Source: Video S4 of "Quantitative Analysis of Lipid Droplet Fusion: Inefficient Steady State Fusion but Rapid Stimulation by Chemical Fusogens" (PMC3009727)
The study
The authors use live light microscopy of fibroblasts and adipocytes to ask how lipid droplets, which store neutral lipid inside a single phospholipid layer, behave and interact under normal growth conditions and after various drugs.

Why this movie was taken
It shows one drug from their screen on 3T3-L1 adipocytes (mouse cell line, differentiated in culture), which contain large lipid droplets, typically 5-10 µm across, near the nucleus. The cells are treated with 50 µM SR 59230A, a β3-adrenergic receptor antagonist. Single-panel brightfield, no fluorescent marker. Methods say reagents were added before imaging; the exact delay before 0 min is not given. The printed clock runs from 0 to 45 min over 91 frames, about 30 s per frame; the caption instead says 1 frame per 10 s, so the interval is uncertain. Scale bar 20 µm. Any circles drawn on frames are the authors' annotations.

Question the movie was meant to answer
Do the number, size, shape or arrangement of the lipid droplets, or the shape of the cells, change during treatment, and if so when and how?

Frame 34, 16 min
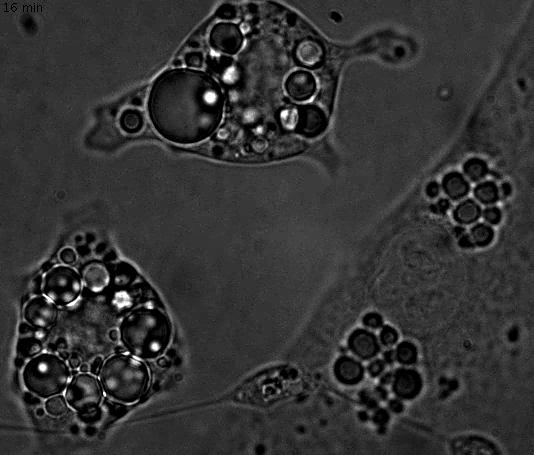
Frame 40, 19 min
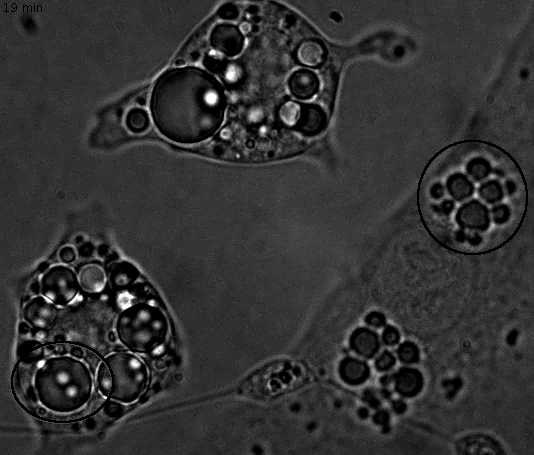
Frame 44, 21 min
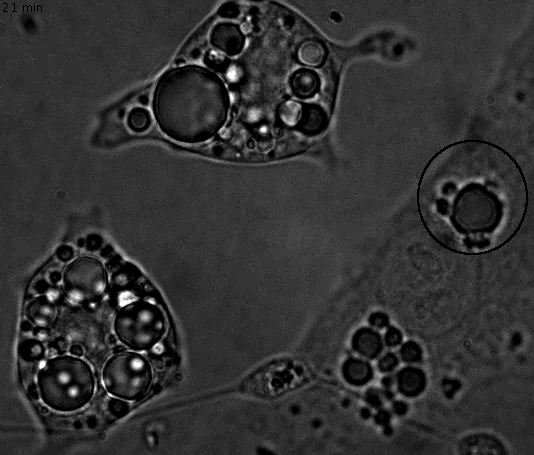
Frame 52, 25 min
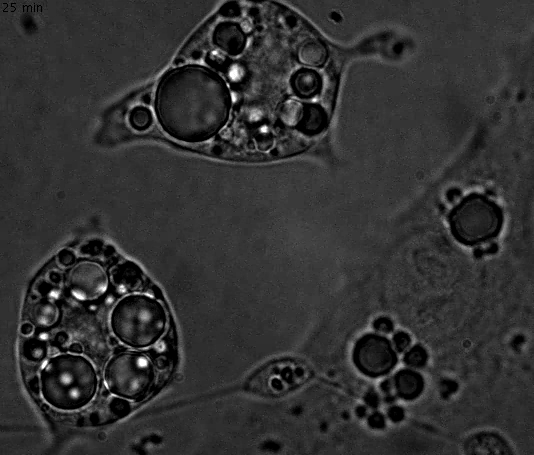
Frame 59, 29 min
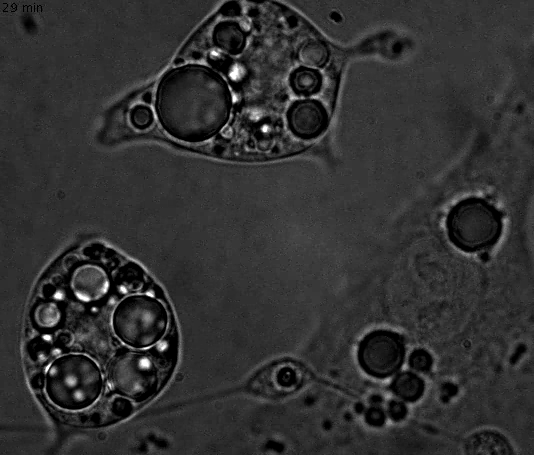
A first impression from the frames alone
One cluster collapses as a chain reaction while a sister cluster in the same cytoplasm waits. The upper cluster goes from many droplets to essentially one within about 1.5 min by the clock, whereas the lower cluster, also touching, stays intact until just afterward and then opens by separate steps over 20 min. Since both share cytoplasm and drug, fusion looks cooperative within a contact network. One merger may stretch or reshape the neighbouring contacts and lower their barrier. Alternatively, the clusters may differ in surface proteins or lipids. This resembles avalanche coarsening in foams and emulsions, here inside a cell.

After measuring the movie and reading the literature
Fat droplet cluster merges quickly; neighbour cluster already merging
In one drug-treated fat cell, a cluster of touching fat droplets collapses into one large droplet within three frames, but its sister cluster had already begun merging and some droplets beside the new ones stay separate for minutes, so whether one merger triggers the next is not settled.

The test that would settle this, comparing waits next to a new droplet with waits far from it, could not be run on two clusters in one cell. What follows is description plus weak statistics.

In this thin adipocyte, two droplet clusters lie on either side of the nucleus. The first reader saw the upper one collapse while the lower one waited, and proposed that one merger triggers the next.

The collapse is real in one of two clusters. At frames 42, 43 and 44 the main upper droplets become one, with a quiet cell-free background.

The contrast is mostly wrong. The lower cluster fused first, at 34, and again at 37; the upper's first merger was at 36. At 46 the lower cluster turned three droplets into one within a frame. Both clusters therefore started within two frames of each other, consistent with the bounded fusion window the paper reports, though two clusters can agree by chance.

Evidence for a chain reaction is divided. For it, three mergers joined at least three droplets each within one frame, and a constant-rate model of independent contacts makes the burst unlikely (p = 0.003 from onset at 33, smaller for earlier onsets; 0.09-0.19 if the cluster is set to finish in 8-11 frames). That model ignores a changing rate and was applied to a burst already picked out. Against it, shuffling cluster identity over event frames gives no excess (p = 0.62 and 0.80; p = 0.08 counting every merger). After nine listed products, two had another merger within two frames and seven did not. My first wait list had errors; corrected from checks, the median wait is about 6-7 frames rather than 10. About five small droplets on the upper product last 10-21 frames or longer, and a large one stays beside the lower product for 40.

Video S6, chosen by the authors for sequential fusion, repeats both halves in two of two groups scored: quick successive mergers, then a touching neighbour that waits. It is one of four movies opened. The authors already highlight sequential fusion of three droplets. Cascades of merging bubbles are known in foams, where faster imaging was needed to resolve them.

My judgement is independent failure in a shared, time-varying window, about 50%; a contact cascade, about 25%, perhaps limited to large droplets. Mechanism is untested. At 10-30 s per frame this movie cannot decide, and the finding illustrates reported behaviour with an open question attached.

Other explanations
R1. Contact-network cascade, the reader's idea (about 25%). Needs shorter waits next to a product than far from it: not tested. For: 3 multi-droplet mergers within a frame; sequels 42 to 43 to 44; 2 of 2 scored groups in Video S6; the constant-rate model p values. Against: no further merger of the cluster within 2 frames of 34, 36 or 46; about five small droplets on the upper product last 10-21 frames or longer; the right-hand lower droplet stays close to or touching the 46 product until 86; in Video S6 the chain product's next neighbour stays beside it for 30 frames. A short-range or large-droplet-only cascade is not excluded.
R2. The clusters differ in surface composition or local drug exposure (about 15%). Needs a surface marker: none here. Near-simultaneous onset gives it little support.
R3. Cell rounding or retraction squeezes the clusters (about 5%). Shape was not measured. The paper says other rounding treatments caused no fusion, which argues against rounding as sole cause.
R4. Focus, display or editing artefact (under 1%): excluded by quiet background and persistent products.
About 5% left for causes not considered.

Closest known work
Nearest, opened: PMC3009727 (source). Same movie; rapid fusion of adjacent droplets in a bounded window, and sequential fusion of three adjacent droplets. Left as new: only a description of timing in two clusters of one cell; no cooperative mechanism is shown.
PMC6704127 (opened, passages): in metal foam one bubble merger can trigger others, four bubbles merging into one as a cascade that only faster imaging separated. Same idea; different material. It cites avalanche work in foams and bubble rafts (references 28-31, not opened).
PMC12692553 (opened by keyword only, no match; abstract opening seen): activation barrier for coalescence in protein-free droplets.
PMC3237475, PMC4755750, PMC3145623, PMC9989828 (not opened; abstract openings seen): FSP27, CIDEA, phosphatidic acid and Cidec in droplet clustering, growth or lipid transfer.
Six searches found no test of cooperative fusion within droplet clusters in cells; openly licensed titles and abstracts only.

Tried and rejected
1. Automatic space-time clustering of change peaks gave excess clustering at nearly every setting (p = 0.000 in most, 0.06-0.17 at the widest time window in Video S3), formally in favour of a cascade. Rejected because one merger gives several peaks 20-50 px apart and Video S3 peaks include the printed clock and annotation. 2. Automatic droplet areas: the summed volume index is not conserved across mergers (upper 60,000 to 137,000), because segmentation merges and splits droplets and the dark ring inflates sizes; volume conservation is therefore untested and counts are by eye. 3. Constant-rate contact simulation: kept as evidence against my reading, with its limits. 4. The neighbour-wait list had errors, corrected above; it has no matched remote-contact control, omits small-droplet events such as 37 and 53-55, and its median of 10 is withdrawn.

